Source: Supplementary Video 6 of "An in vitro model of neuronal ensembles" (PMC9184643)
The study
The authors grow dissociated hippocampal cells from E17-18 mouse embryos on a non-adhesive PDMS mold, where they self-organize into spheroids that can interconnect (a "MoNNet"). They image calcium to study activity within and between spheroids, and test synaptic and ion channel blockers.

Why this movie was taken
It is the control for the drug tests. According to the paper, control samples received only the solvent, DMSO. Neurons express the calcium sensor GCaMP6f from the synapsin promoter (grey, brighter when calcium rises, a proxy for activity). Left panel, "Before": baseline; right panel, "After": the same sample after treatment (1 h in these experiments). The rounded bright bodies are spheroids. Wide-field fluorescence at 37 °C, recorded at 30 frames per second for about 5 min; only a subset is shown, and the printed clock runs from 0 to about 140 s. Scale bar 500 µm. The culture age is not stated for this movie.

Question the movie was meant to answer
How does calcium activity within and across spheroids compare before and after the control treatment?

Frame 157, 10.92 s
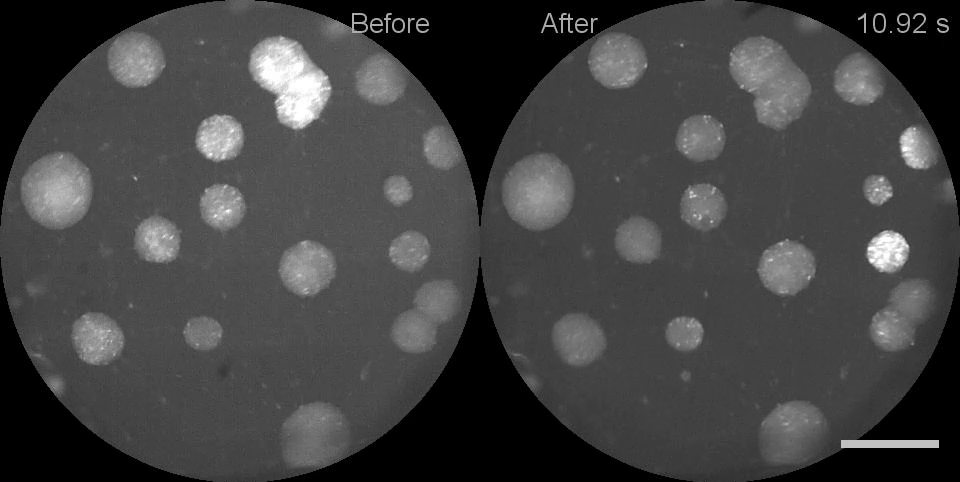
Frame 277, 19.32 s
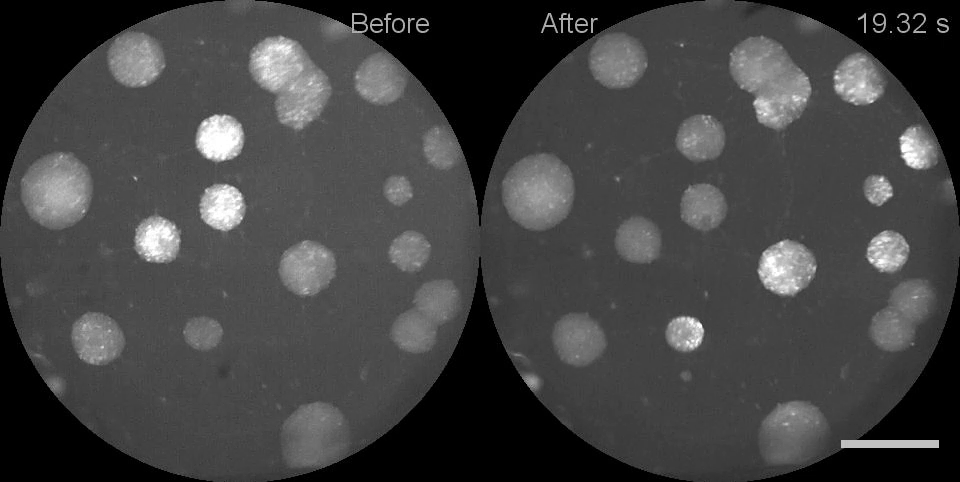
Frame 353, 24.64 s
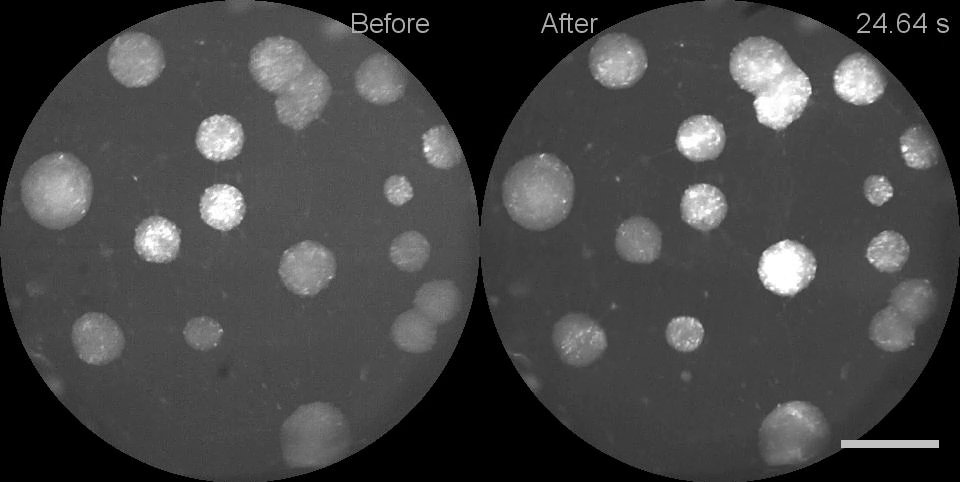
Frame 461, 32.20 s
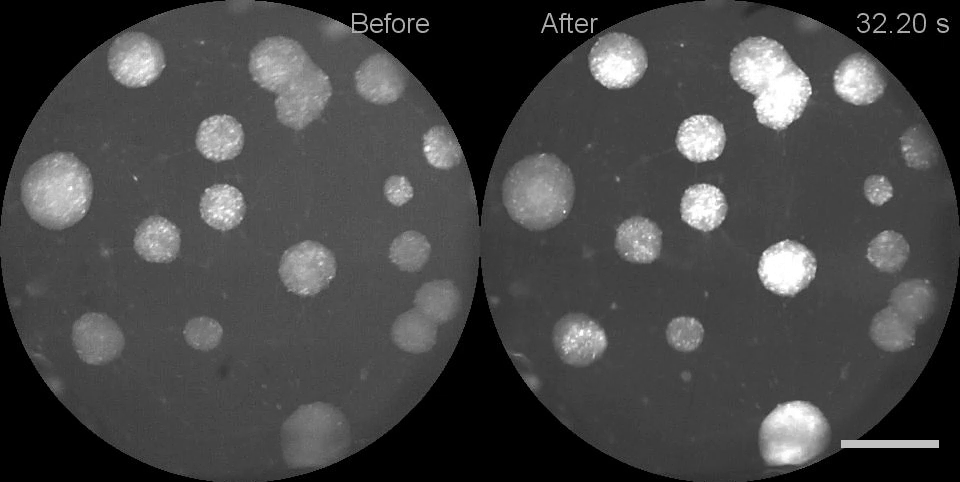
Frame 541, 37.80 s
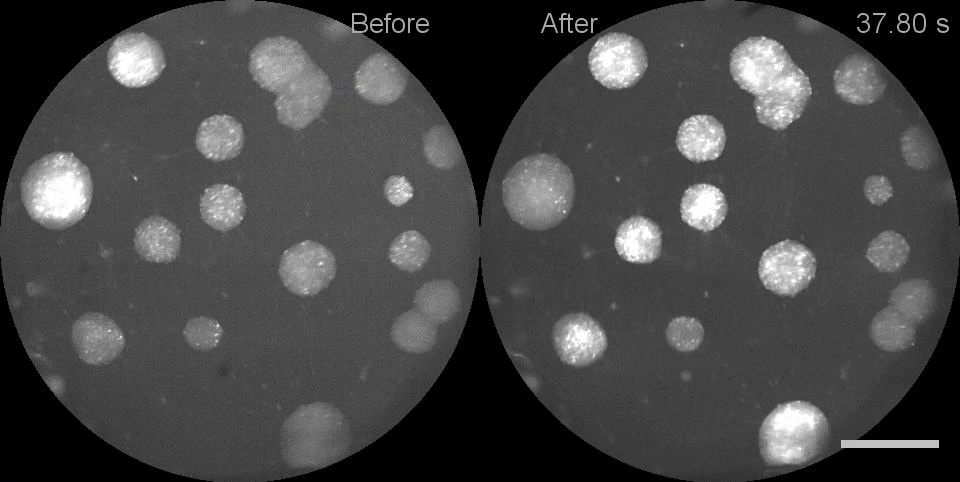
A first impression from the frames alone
The same slow burst sequence (fused pair, then trio, then upper-left) repeats about 60-75 s apart both before and after DMSO. Seen: before treatment the fused pair glows at about 4-12 s, the trio at about 16-24 s and the upper-left spheroid at about 36-40 s. A second pass has the fused pair at about 67-80 s, the trio at about 65-82 s and the upper-left spheroid at about 96-108 s. After DMSO the fused pair (24-36 s), the trio's first two members (25-37 s) and the upper-left spheroid (32-44 s) are active, then again at about 88-104, 96-113 and 96-113 s. The summary noted repetition only after DMSO; the contact sheets suggest that part of the order and interval is shared with baseline. Inference: this may be a preserved slow sequence across separate spheroids. Delays of several to tens of seconds far exceed axonal conduction, so the pace would have to come from slow recovery, slow accumulation of drive or a diffusible signal. The trio's second baseline pass overlaps the fused pair, so the order is not strict. Two passes per recording could be coincidence among 17 units that each burst about once a minute.

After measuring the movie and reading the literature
Repeating burst order is no better than chance
In one culture, clumps of neurons each light up about once a minute, but the order in which they do so is not detectably kept between the recordings before and after solvent treatment.

Two limits come first. The movie shows one sample and only two cycles per recording, so the full 5 min data and other DMSO samples remain untested. The supplementary raster images for this experiment could not be opened.

The finding says that one slow burst sequence (fused pair, trio, upper-left spheroid) repeats about once a minute both before and after DMSO. The bursts are there: each claimed spheroid fires twice in each 140 s recording. Registration is stable and no frames are repeated.

The order fails. It holds in 1 of 4 passes. In the second baseline pass two trio members lead the pair; after DMSO the upper-left spheroid precedes the third trio member both times. The pair-to-upper-left delay is 27-29 s at baseline and 6 s after DMSO. What is kept is weak: the pair leads the first trio member and the upper-left spheroid in 4 of 4 passes. Yet across the 7 slow spheroids with two bursts in both recordings, no ordered triple survives all four passes; shifted data give 1.1 on average.

Similarity between recordings is ordinary against surrogates that keep each spheroid's own intervals: p=0.19 for all units, p=0.10 for the six picked by eye. Every one of 200 surrogate sets held some group of six matching at least as well. Planted sequences with 10 s jitter are found in at least 99% of trials, but those with 20 s jitter in only 26-53%, so a very loose order could be missed. Repeat within a recording equals its surrogates.

The simplest account, inferred rather than shown, is weakly coupled bursters, each recovering over about a minute. They are not fully independent: fast fluctuations correlate above chance in both recordings, chiefly in touching pairs and in two neighbouring trio members. An apparently preserved fast-coupling map vanishes when one of those neighbours is dropped. The paper shows synaptic links between spheroids and no global coupling among unconnected ones, which speaks against a diffusible signal; we ran no test of mechanism.

In five other movies, within-recording recurrence beats surrogates in 2 of 7 panels, both with zero-lag synchrony. None can test before/after preservation.

The paper's figure for this experiment plots rates and correlations, not order. The nearest known work, clustered cultures igniting in similar sequences within a few hundred milliseconds, already covers inter-cluster order. Nothing new and positive is left here.

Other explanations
1) Preserved slow sequence across spheroids. For: pair-to-T1 lag is positive in 4 of 4 passes (0.9-12.6 s); UL fires after the pair in 4 of 4; six chosen units p=0.10 uncorrected. Against: full order in 1 of 4 passes; pair-to-UL lag falls from 27-29 to 6 s; 0 ordered triples kept; 17 units p=0.19. In a repeating cycle, 'after' within half a period is weak evidence. About 4%.
2) A sequence stable within each recording but reset between them. For: pair-to-UL lag repeats within 2 s in both recordings. Against: pair-to-T2 and pair-to-T3 lags do not repeat (9.8 to -0.5 s and 9.8 to -4.7 s before; 1.2 to 9.5 s and 10.4 to 29.4 s after); repeat no higher than surrogates. About 8%; needs the full recordings.
3) Diffusible signal. Against: the paper finds no global connectivity in unconnected spheroids; the two isolated-spheroid panels measured have zero-lag correlations 0.03 (at its surrogate limit 0.03) and -0.03. No wave test was run. Under 3%.
4) Artefact of drift, splicing or copied panels. Against: checks. Under 2%.

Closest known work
Nearest: PMC4154651 (opened, passages): calcium imaging of clustered neuronal cultures; groups of clusters ignite in sequences within a few hundred milliseconds, similar but not identical between bursts. Same: inter-cluster order and delays. Differs: delays here are seconds to tens of seconds, and no preserved order is detected. Nothing is left as a new positive finding.
PMC9184643 (opened): the source; synchrony and correlation stability, no sequence analysis in what was read.
PMC5802926 (opened, passages): hippocampal superbursts of tens of seconds with repeatable internal spike motifs; cites motifs conserved across ultra-slow (<0.01 Hz) cycles. Differs: one dense network on electrodes.
PMC10534818 (opened, passages): burst rate and duration in 3D cluster networks; bursts under 1 s; no slow sequence in passages read.
PMC4815764 (search abstract only): repeating spatiotemporal patterns in synchronized bursts.

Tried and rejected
- Preserved fast-coupling map before vs after: r 0.49, Mantel p<0.001 with touching pairs; 0.38, p=0.001 controlling distance; 0.22, p=0.01 without touching pairs; 0.30, p 0.004-0.007 with one unit per touching pair. It falls to r 0.04-0.13, p 0.12-0.32 once T1 or T2 is dropped. Rests on 1 close pair.
- Slow correlation similarity among the 9 unclaimed slow units: r 0.27, p=0.08; not pursued.
- Best six-unit set in the data (FP1, FP2, R, BIG, T1, T2): 0.624, but search-corrected p=0.22.
- First repeat test in other movies gave p<0.001 for one isolated-spheroid panel, the negative control (shared slow decay, split segments). After baseline removal with touching bodies kept whole, isolated panels gave p=0.56 and 0.82. First version discarded.
- One common shift of the whole sequence after DMSO: fits the pair (+22 s), not UL (+2.5 s) or trio.
- A check segmentation clips edge spheroids; main claims use hand ROIs.

